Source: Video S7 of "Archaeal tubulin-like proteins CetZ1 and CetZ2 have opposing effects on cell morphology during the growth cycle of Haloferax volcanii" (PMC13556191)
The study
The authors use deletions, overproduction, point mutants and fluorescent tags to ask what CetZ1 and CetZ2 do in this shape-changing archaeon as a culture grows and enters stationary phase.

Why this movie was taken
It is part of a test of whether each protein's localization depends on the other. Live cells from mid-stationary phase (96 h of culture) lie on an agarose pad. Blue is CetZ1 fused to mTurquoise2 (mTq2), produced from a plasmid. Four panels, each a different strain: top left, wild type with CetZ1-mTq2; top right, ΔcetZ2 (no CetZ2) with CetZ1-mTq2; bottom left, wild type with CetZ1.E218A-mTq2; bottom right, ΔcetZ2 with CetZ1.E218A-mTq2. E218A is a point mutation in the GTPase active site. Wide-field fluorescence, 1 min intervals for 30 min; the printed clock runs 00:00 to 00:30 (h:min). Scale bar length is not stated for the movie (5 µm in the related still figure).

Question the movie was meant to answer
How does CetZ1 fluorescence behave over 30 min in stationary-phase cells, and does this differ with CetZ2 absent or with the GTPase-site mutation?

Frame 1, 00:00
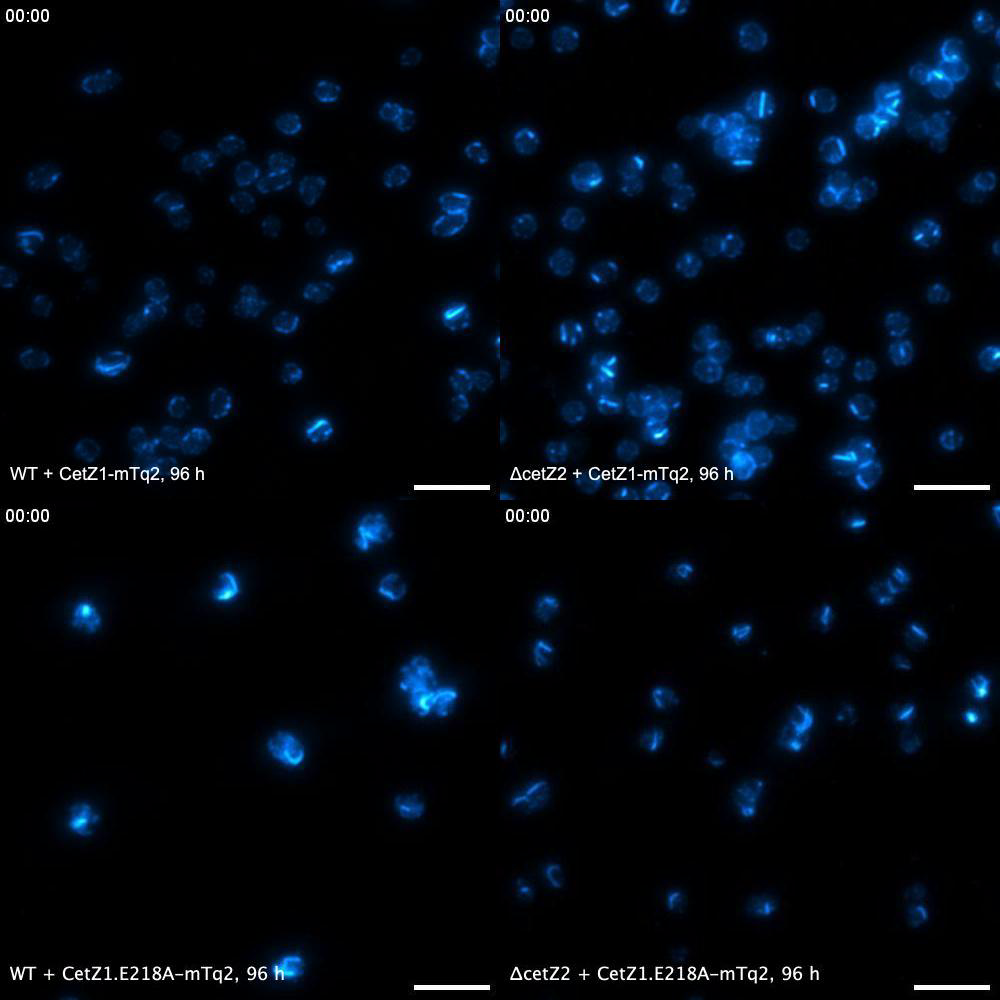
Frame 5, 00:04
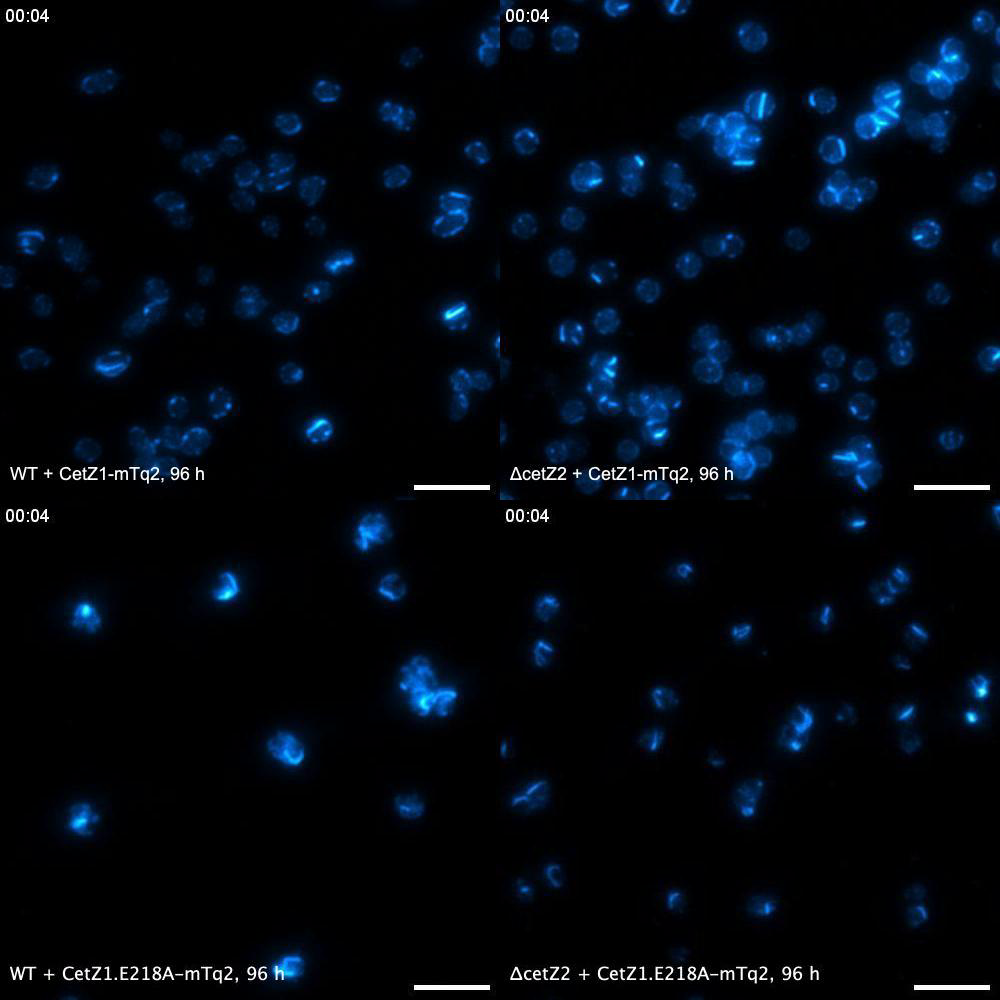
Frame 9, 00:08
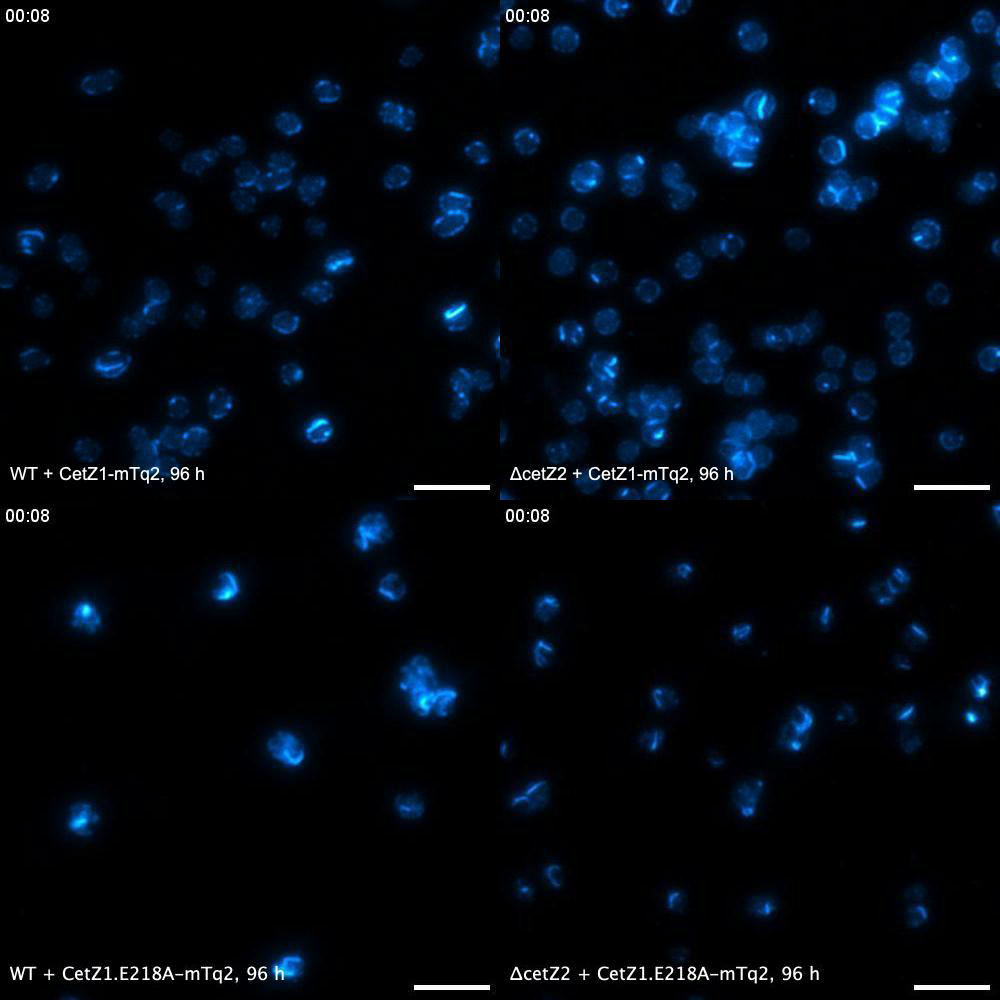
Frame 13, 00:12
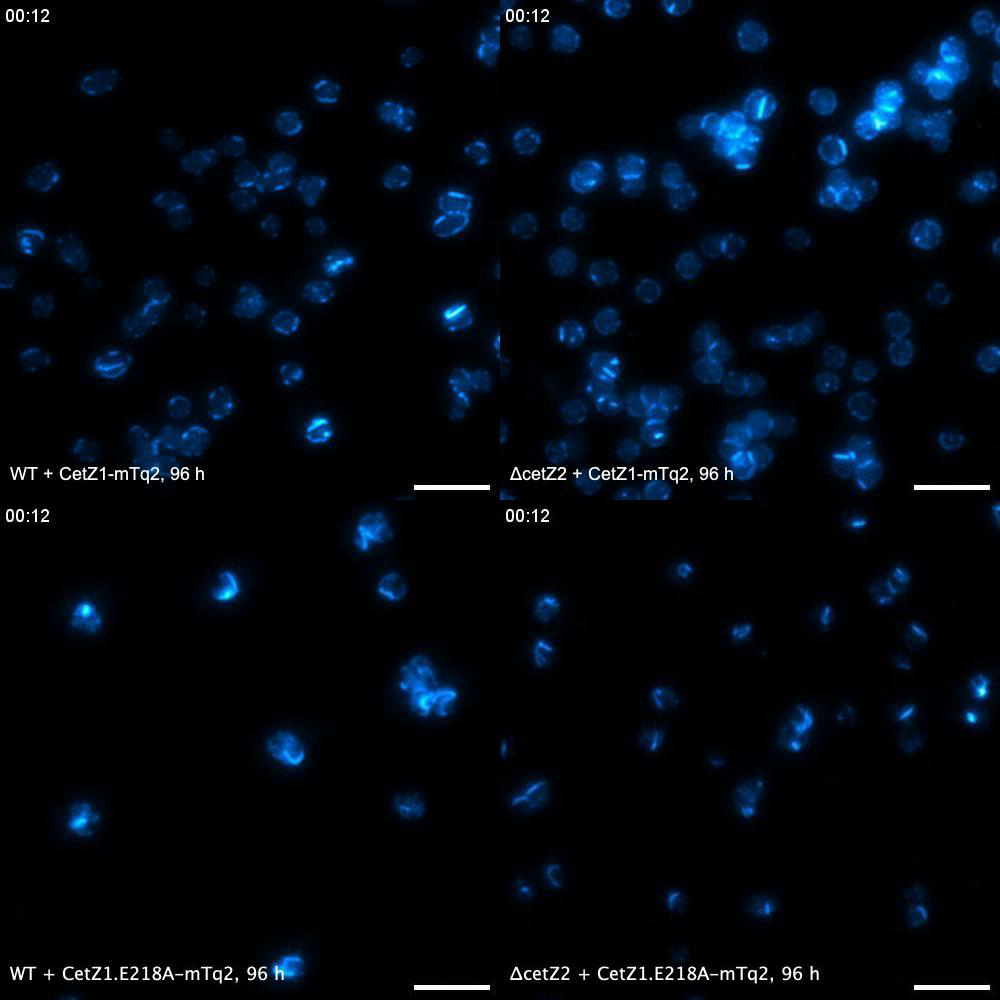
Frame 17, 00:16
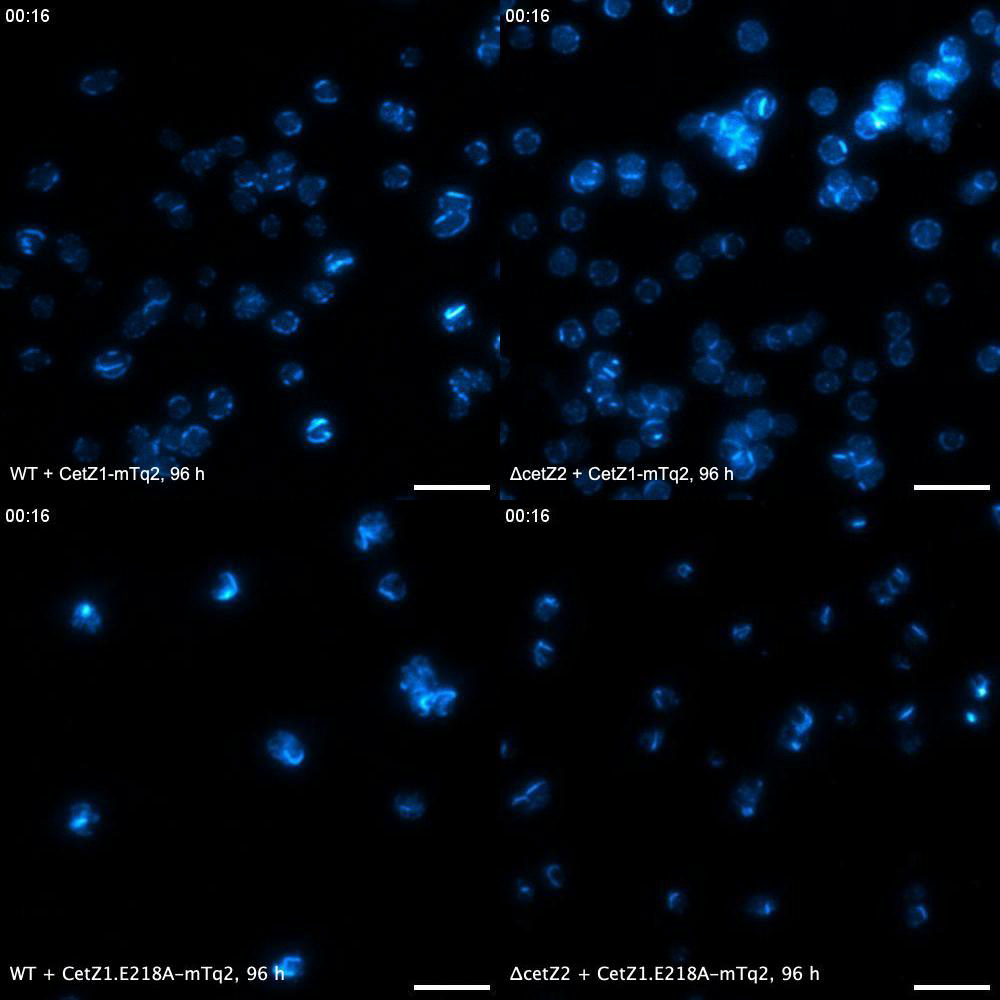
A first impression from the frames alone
CetZ1 bands build up at cell-cell contacts while rods are lost. Seen: in the pair left of the upper clump, an oblique rod in the upper cell shrinks and a straight band appears along the contact by about 00:11, then stays bright to the end. In the mid-field pair a contact line sharpens gradually and is strongest late. Inference: two overlapping rims would give a fixed excess at the contact, so a rising band with flatter outer rims suggests CetZ1 is recruited there. The contact could be a late division site or an adhesion between separate cells. CetZ1 is mainly linked to rod shape and motility, so enrichment at a contact or septum would be unexpected. Focus drift could contribute.

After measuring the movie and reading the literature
CetZ1 band builds at two cell contacts
In archaeal cells lacking CetZ2, a band of the tubulin-like protein CetZ1 brightens where the cells of two named pairs touch, but only 3 of 14 contacts brighten more than 1.4-fold, the same share as free cell edges, so attraction of the protein to contacts is not shown.

The deciding tests, a z-stack and a membrane dye, cannot be run on this movie, and the population test went against contact recruitment: 3 of 14 contacts brighten more than 1.4-fold (21%), against 19% of free edge arcs.

What is seen. CetZ1 is a tubulin-like protein that forms filaments in Haloferax; without CetZ2 its bright rods shrink, as the authors report. In one touching pair a band grows along the contact as a rod in the upper cell shortens. Contact signal rises 2.7-fold, outer rims 1.6- and 1.1-fold, mostly in frames 5-13 and from one end. A second pair starts with a band that brightens 1.5-fold. Drift, saturation and a single focus step do not explain this. Histogram-matching bleach correction, used on the paper's time-lapse data, can exaggerate fold changes, but the first band also climbs in rank, from the 87th to the 99.9th percentile of isolated-cell pixels, which rescaling cannot do. In the GTPase-mutant panels no cell pixel rises 1.5-fold.

What is not supported. Without the two named pairs the contact-to-rim ratio is flat (0.97 to 1.00, p=0.34). Wild-type contacts rise modestly too, and three contacts in Video S8 show no clear band build-up.

My explanation, about 55% likely, is general remodelling of CetZ1 at the envelope, made conspicuous where two envelopes meet edge-on; a simulated uniform label already gives ratios up to 1.3. Six of eight isolated cells with a bright spot lost over a quarter of it, and four of these six gained signal elsewhere; two neighbours show this by eye. But loss and gain are uncorrelated across 20 cells (rho 0.08), and only two of the six formed a brighter peak elsewhere. So a direct flow from rod to band is untested inference.

Also against me: four of 14 contacts exceed the 95th percentile of summed free arcs, and the named pairs reach 1.76 and 2.30. A local preference in some pairs, a septum, or a height change remains possible; the first pair's total rises 45%, which redistribution alone would not give.

The nearest opened papers describe rod shrinkage and edge patches (source) and midcell or polar CetZ1 in log-phase rods (PMC11621097), not contact bands. Figures S6 and S8 were viewed; Fig. 5 could not be opened. What is left as new is a description of two pairs.

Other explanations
1. Preferential CetZ1 recruitment to contacts: ~17%. For: 4/14 contacts exceed the null; named pairs at p~0.01 and 0.002, but picked after looking. Against: 3/14 vs 19% growth above 1.4x; no rise without the named pairs; 0 of 3 clear contact bands in Video S8.
2. Focus or height change of individual cells: ~15%. For: widefield, no z-stack; pair 1 total rises 45%; panel sharpness dips and recovers. Against: steady edge width, staggered onsets, growth from one end, outer edges not in step; E218A panels show no such rise, though they are separate fields.
3. Display rescaling: ~5% as sole cause; likely inflates the fold change. Methods apply histogram-matching bleach correction to time-lapse data; not stated for this file. Rank order still changes.
4. Late division septum: ~8%. Cannot be tested without FtsZ1/SepF; no constriction or separation seen in 30 min and the partners differ in size and brightness.

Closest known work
PMC13556191 (source, opened): reports rod shrinkage without CetZ2 and CetZ1 edge patches from this movie; passages read do not mention contact bands or redistribution. PMC11621097 (opened, passages): nearest other paper; same CetZ1-mTq2 fusion at midcell, edges and poles of log-phase rods under MinD2/MinD4 control; not contacts between stationary plates. PMC10606840 (opened, passages): tubulin-family deletions alter shape in early biofilm and CetZs are stated not to be required for division; passages read do not address contacts. Abstract only: PMC7838353 (cell-cell bridges with thin helical filaments), PMC8187382 (SepF with FtsZ1/2 at midcell). Left as new: a description of two pairs whose contact band brightens.

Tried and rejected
Rejected as main cause: lateral drift, saturation of pair 1, one synchronous focus step; pure monotone rescaling. Not supported: contact specificity; specificity to the cetZ2 deletion (wild-type contacts rise too); a quantitative rod-to-elsewhere transfer (rho 0.08). My first draft said isolated cells rebuild similar patches; the count narrows this to 2 of 6 spot-losing cells. Limits: contacts and circles partly manual, crowded clumps left out, display values from a compressed colour-mapped video, one field per strain.

